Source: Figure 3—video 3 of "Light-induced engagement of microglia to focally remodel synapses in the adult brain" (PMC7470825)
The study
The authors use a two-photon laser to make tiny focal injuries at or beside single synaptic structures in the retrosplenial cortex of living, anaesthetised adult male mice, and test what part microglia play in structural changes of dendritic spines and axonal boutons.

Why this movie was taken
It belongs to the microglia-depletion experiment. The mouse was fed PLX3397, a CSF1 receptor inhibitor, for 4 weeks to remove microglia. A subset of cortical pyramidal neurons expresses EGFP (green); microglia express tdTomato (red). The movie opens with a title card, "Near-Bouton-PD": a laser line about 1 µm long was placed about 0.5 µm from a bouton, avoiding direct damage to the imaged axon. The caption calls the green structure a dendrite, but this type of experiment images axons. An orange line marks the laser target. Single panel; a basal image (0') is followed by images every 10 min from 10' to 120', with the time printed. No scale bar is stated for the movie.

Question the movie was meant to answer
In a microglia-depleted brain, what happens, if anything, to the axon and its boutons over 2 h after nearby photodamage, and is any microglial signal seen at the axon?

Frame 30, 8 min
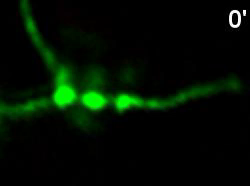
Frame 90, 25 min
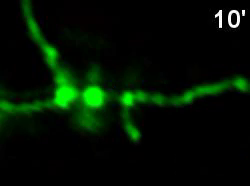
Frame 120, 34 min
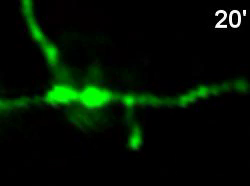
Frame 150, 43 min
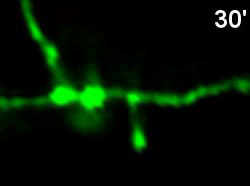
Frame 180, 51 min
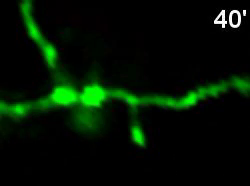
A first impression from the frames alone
An en passant bouton may convert into a stalked, terminal-like bouton. A large saturated swelling sits on the shaft at baseline. It is smaller at 10' and 20', and from 40' is little more than shaft. Meanwhile the side process gains a bright bulb by 20' on a thin neck and keeps it. Loss at the parent and gain at the tip could mean that bouton contents moved out along a new stalk, rather than a filopodium simply growing from an intact bouton. Cytosolic EGFP cannot show vesicles or mitochondria, and saturation and focus prevent a mass balance.

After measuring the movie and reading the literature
Axon swelling shrinks as a stalked knob grows
On one axon in one movie, after a tiny laser injury in a mouse brain depleted of microglia, a synaptic swelling shrank but did not vanish while a side process with a bright knob grew from the same spot and stayed for two hours; whether anything moved from one to the other is untested.

What could not be tested comes first. No label in this movie marks vesicles or mitochondria, the images saturate, and only one axon is available in this condition. The only test of transfer that could be run, a balance of green signal in the display pixels, did not support it.

What is seen, on 1 of 1 axon: before damage the third bouton is a large, saturated swelling and the space beside it is black (max 1 of 255). Ten minutes later a process extends from it, brightest at its tip, and it is present in all 12 later images. By 20-30' it carries a bright bulb beyond a dimmer neck. Over the same images the bouton shrinks: green above shaft level falls from at least 38.8k to 16.3k at 20' and 7.8k at 40'. It does not vanish. Its peak stays at least 1.5 times the shaft, does not fall relative to shaft in the first 20', and its excess wanders without trend afterwards. The neck is dimmer, but not measurably narrower, than the bulb.

Did contents move out along the stalk? If a fixed volume had moved, the sum should hold. Instead side signal rises unevenly from 35k to 69k and the raw sum doubles. Normalised to one neurite the sum is roughly level; to another it rises. Parent and side are not significantly anticorrelated after onset. Neighbouring boutons brightened in 12 of 12 images, so material may have gone sideways. A change of view between 0' and 10' is visible at the axon's far end and may exaggerate the loss, but hardly creates an attached, lasting process in black territory.

The most economical account is a protrusion that acquires a bulb while its parent is reshaped. A fly filopodium can form a bouton lacking vesicles, so a bulb alone is no evidence of transfer. Cultured neurons do show presynaptic signal apparently flowing into filopodia, the nearest precedent.

Figure 3E1 already marks this bouton as lost and this process as a filopodium. The passages read do not ask whether one became the other. What remains is that question, posed by one example: by shape, such a protrusion is elsewhere scored as a terminaux bouton. Neither of 2 other near-bouton movies shows the full pattern; one is partly similar. Photodamage or absence of microglia as a cause is untested. The decisive experiment is labelled synaptophysin or bassoon with unsaturated stacks.

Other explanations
(1) Conversion or outflow of parent contents into the bulb, about 15%. For: timing, place, and a total that stays roughly level under one of two normalisations. Against: raw sum doubles, other normalisation rises up to 2.6-fold, 0 of 2 other near-bouton movies show it, cytosolic EGFP reports volume only. (2) Change of viewing depth. For: the right end of the axon reads 4.3k at 0' and 20.0k at 10', and second bouton to junction distance goes from 32 to about 45 px; stacks have only 5-10 sections 1 um apart. Against: process joins an in-focus shaft, territory is fully black at 0', present in 12 of 12 later images. As full explanation about 10%; as a part of the apparent parent shrinkage quite possible and not excluded. (3) EGFP or volume moved sideways along the axon: boutons 1+2 read 203k at 0' and 206-271k in 12 of 12 later images (saturated). Compatible with the best account, but would mean the loss did not go into the bulb. (4) Overlap of another axon in projection, about 5%: the process joins the shaft in every image.

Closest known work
Nearest: PMC13715708 (opened, passages). Presynaptic filopodia emerge from active boutons and deform them; a synaptophysin-based sensor signal sometimes appears to flow from bouton into filopodium or appears later at its tip; some persist, 'potentially maturing into stable synapses or collateral branches'. Same: redistribution from bouton to process. Differs: that signal is in cultured neurons with labelled protein; no loss of the parent in the passages read. What is left as new: one in vivo adult, injured, microglia-depleted example in which the parent shrinks as a bulb-tipped process persists, with transfer untested. PMC6709223 (opened): fly filopodium growth followed in minutes by a bouton lacking vesicles. PMC12969063 (opened) and PMC12119023 (opened): terminaux and en passant boutons gained and lost on cortical axons over days; no type conversion in the passages read. PMC3693093 (opened): GABAergic bouton turnover. PMC5964317 (abstract in search only): microglia and spine head filopodia. PMC7470825 (opened): the source.

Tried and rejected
My first parent/tip measurement used wrong sheet-to-pixel offsets and is discarded; checks replace it. In a check the 27.6 px parent width at 90' is a measuring failure and tip ends are clipped by the window. Repeated frames and saturation were rejected as causes of the new process; focus change was not rejected as part of the parent's shrinkage. The mass balance is undecided because both references vary about two-fold and the parent (at 0') and bulb (from 30') saturate. In fig1-video6 automatic components merged neighbouring boutons, so no balance was drawn.

